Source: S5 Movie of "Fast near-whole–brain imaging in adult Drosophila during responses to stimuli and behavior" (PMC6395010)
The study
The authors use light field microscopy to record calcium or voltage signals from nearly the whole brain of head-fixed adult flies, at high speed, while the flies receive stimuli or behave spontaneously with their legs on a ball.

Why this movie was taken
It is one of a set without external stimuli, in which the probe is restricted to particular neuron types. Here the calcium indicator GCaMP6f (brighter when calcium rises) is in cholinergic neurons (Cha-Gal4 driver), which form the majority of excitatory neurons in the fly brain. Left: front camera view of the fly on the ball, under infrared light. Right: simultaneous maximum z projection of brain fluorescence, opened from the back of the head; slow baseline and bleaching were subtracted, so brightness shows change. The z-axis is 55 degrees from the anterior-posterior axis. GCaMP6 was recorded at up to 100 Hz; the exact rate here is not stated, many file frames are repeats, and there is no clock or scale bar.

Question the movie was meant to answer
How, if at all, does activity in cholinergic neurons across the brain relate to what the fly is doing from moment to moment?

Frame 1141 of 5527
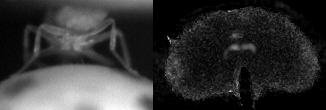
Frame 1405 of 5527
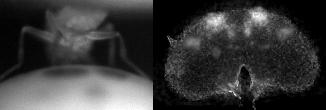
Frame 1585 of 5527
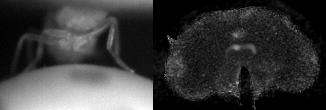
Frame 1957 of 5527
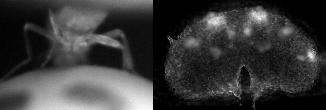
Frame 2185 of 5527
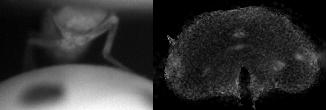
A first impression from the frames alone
Central complex peaks follow recent net turning and relax back at rest, unlike a pure stored heading. The frames show two recurring arrangements. In one (1141, 2569-2682, 4101-4117) the bridge's inner peak is displaced to one side, the outer limb of the opposite half is visible, and the ellipsoid body spot is compact and displaced the other way from its position in the second arrangement. In the other (3470-3628, 5047-5205) the inner peak lies close to the midline, the opposite outer limb shows, and the ellipsoid body signal is broader. The earlier notes tie these shifts to the ball's recent net turn and report the peak slipping back during pauses (before 3925 and 5521). Established knowledge: E-PG neurons carry one ellipsoid body bump linked to a peak in each half of the bridge. Inference: this pooled cholinergic signal mixes heading-like neurons with turn-rate neurons whose left-right imbalance decays after the turn, so the apparent bump slides without heading changing. Unequal indicator decay could mimic the slip.

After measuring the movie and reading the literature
Fly bridge activity tilts with turns; rest unclear
In one fly, activity in the brain's bridge-shaped navigation centre and in a small spot in front of it leaned to one side after turns one way and to the other side after opposite turns, which the paper already maps, while the claimed return to neutral at rest did not hold up across the pauses.

The half of the claim about rest does not hold up. Scoring every still pause rather than chosen ones left four with enough signal to follow. The bridge peak moved the predicted way in three, but in two of these it overshot as the signal dimmed, and in one it did not move. The balance between half-bridges relaxed in none of three, and the anterior spot returned consistently in none of four. Unequal fading is enough to explain such a slip. I withdraw my earlier statement that relaxation was supported from both sides; it rested on two pauses.

The half about turning is real in this fly. The lower panel of S18B lines up with the movie at 100 file frames per second and gives signed turning, which I transcribed by hand. Taking all six large turns one way and twelve the other, spot position separates 18 of 18 events, and bridge peak position 18 of 18 but with touching edges; the half-bridge ratio overlaps. The events share one fly and are not independent. Over the whole record a one-to-three-second memory of turning describes bridge position better than current or fully summed turning, but that is a fit mostly to walking, not evidence of decay at rest.

The first reader's geometry needs correcting: the spot moves with the bridge peak, and it looks more like two fixed spots trading brightness than one sliding spot, each going with the opposite half-bridge. That resembles noduli and the known P-EN arrangement (Fig 8). Cell type and the noduli-versus-ellipsoid-body question are untested. The left inner bridge by itself fits a shifting template better, so some compass-like shift may be mixed in.

The paper already plots the turning part. The acetylcholine panel of S5B, the same fly by outline, shows left- and right-turn patches at the anterior spot and along the bridge, and S18A hints at the spot. It does not discuss them or show memory or relaxation in what I read and viewed.

Nothing repeats: S3, the only other movie where the bridge could be tested, gave no significant relation with an unvalidated proxy. The deciding tests, cell-specific indicators, dense ball tracking, darkness and long pauses with a faster indicator, cannot be run on this file. What remains new is a fitted short memory in one fly, and I rate it low.

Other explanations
(1) Unequal fading of calcium or of sources as the signal dims: explains why the peak overshoots at low amplitude in 2 of 4 pauses and is now the likeliest account of the 'slip' (about 60% for that part). Test needed: faster indicator or deconvolution of the original data; not possible here. (2) Stored heading plus the paper's 15-30 s baseline subtraction: simulated stored bumps still fit the full integral best at two lower gains (R2 0.96-0.99), unlike the data; at the highest gain the simulation fitted no model well. About 10%. (3) A compass bump pushed by turning and held near a preferred angle: fits the narrow range and the left-inner shift; 15%. Tests needed: reliable integrated yaw, darkness, E-PG-only and P-EN-only indicators; none can be run on this file. (4) Light-field blur making fixed sources look like one sliding peak: contributes, but cannot alone give turn-specific signs; 10%.

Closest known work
Nearest: PMC5440168 (opened in passages): P-EN neurons of each half-bridge feed the opposite nodulus, respond mirror-symmetrically to turns, give left-right bridge asymmetry and can outlast a turn (~500 ms). Same: turn-signed asymmetry and opposite-side pairing. Differs: cell-specific imaging and recording; here a pooled cholinergic signal with unknown cell type. Left as new: only the 1-3 s leaky fit in one fly, which the pauses do not support as decay at rest. PMC10168698 (opened in passages): whole-brain walking and turning maps including Cha-Gal4; the passages read do not report this relation. PMC6395010 S5B and Fig 8: see above. PMC6283239: abstract only.

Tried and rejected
Own integrated yaw: range 418-1226 degrees depending on smoothing, unusable. Linear and circular heading models. High-pass artefact simulation. Hand-picked windows replaced by all qualifying turns and pauses; the hand-picked half-bridge separation did not survive intact. Rest relaxation as a confirmed effect: withdrawn after a check. Coherent versus mirror shift of the bridge halves: undecided (left r=0.98; right r=0.66 at the search limit).

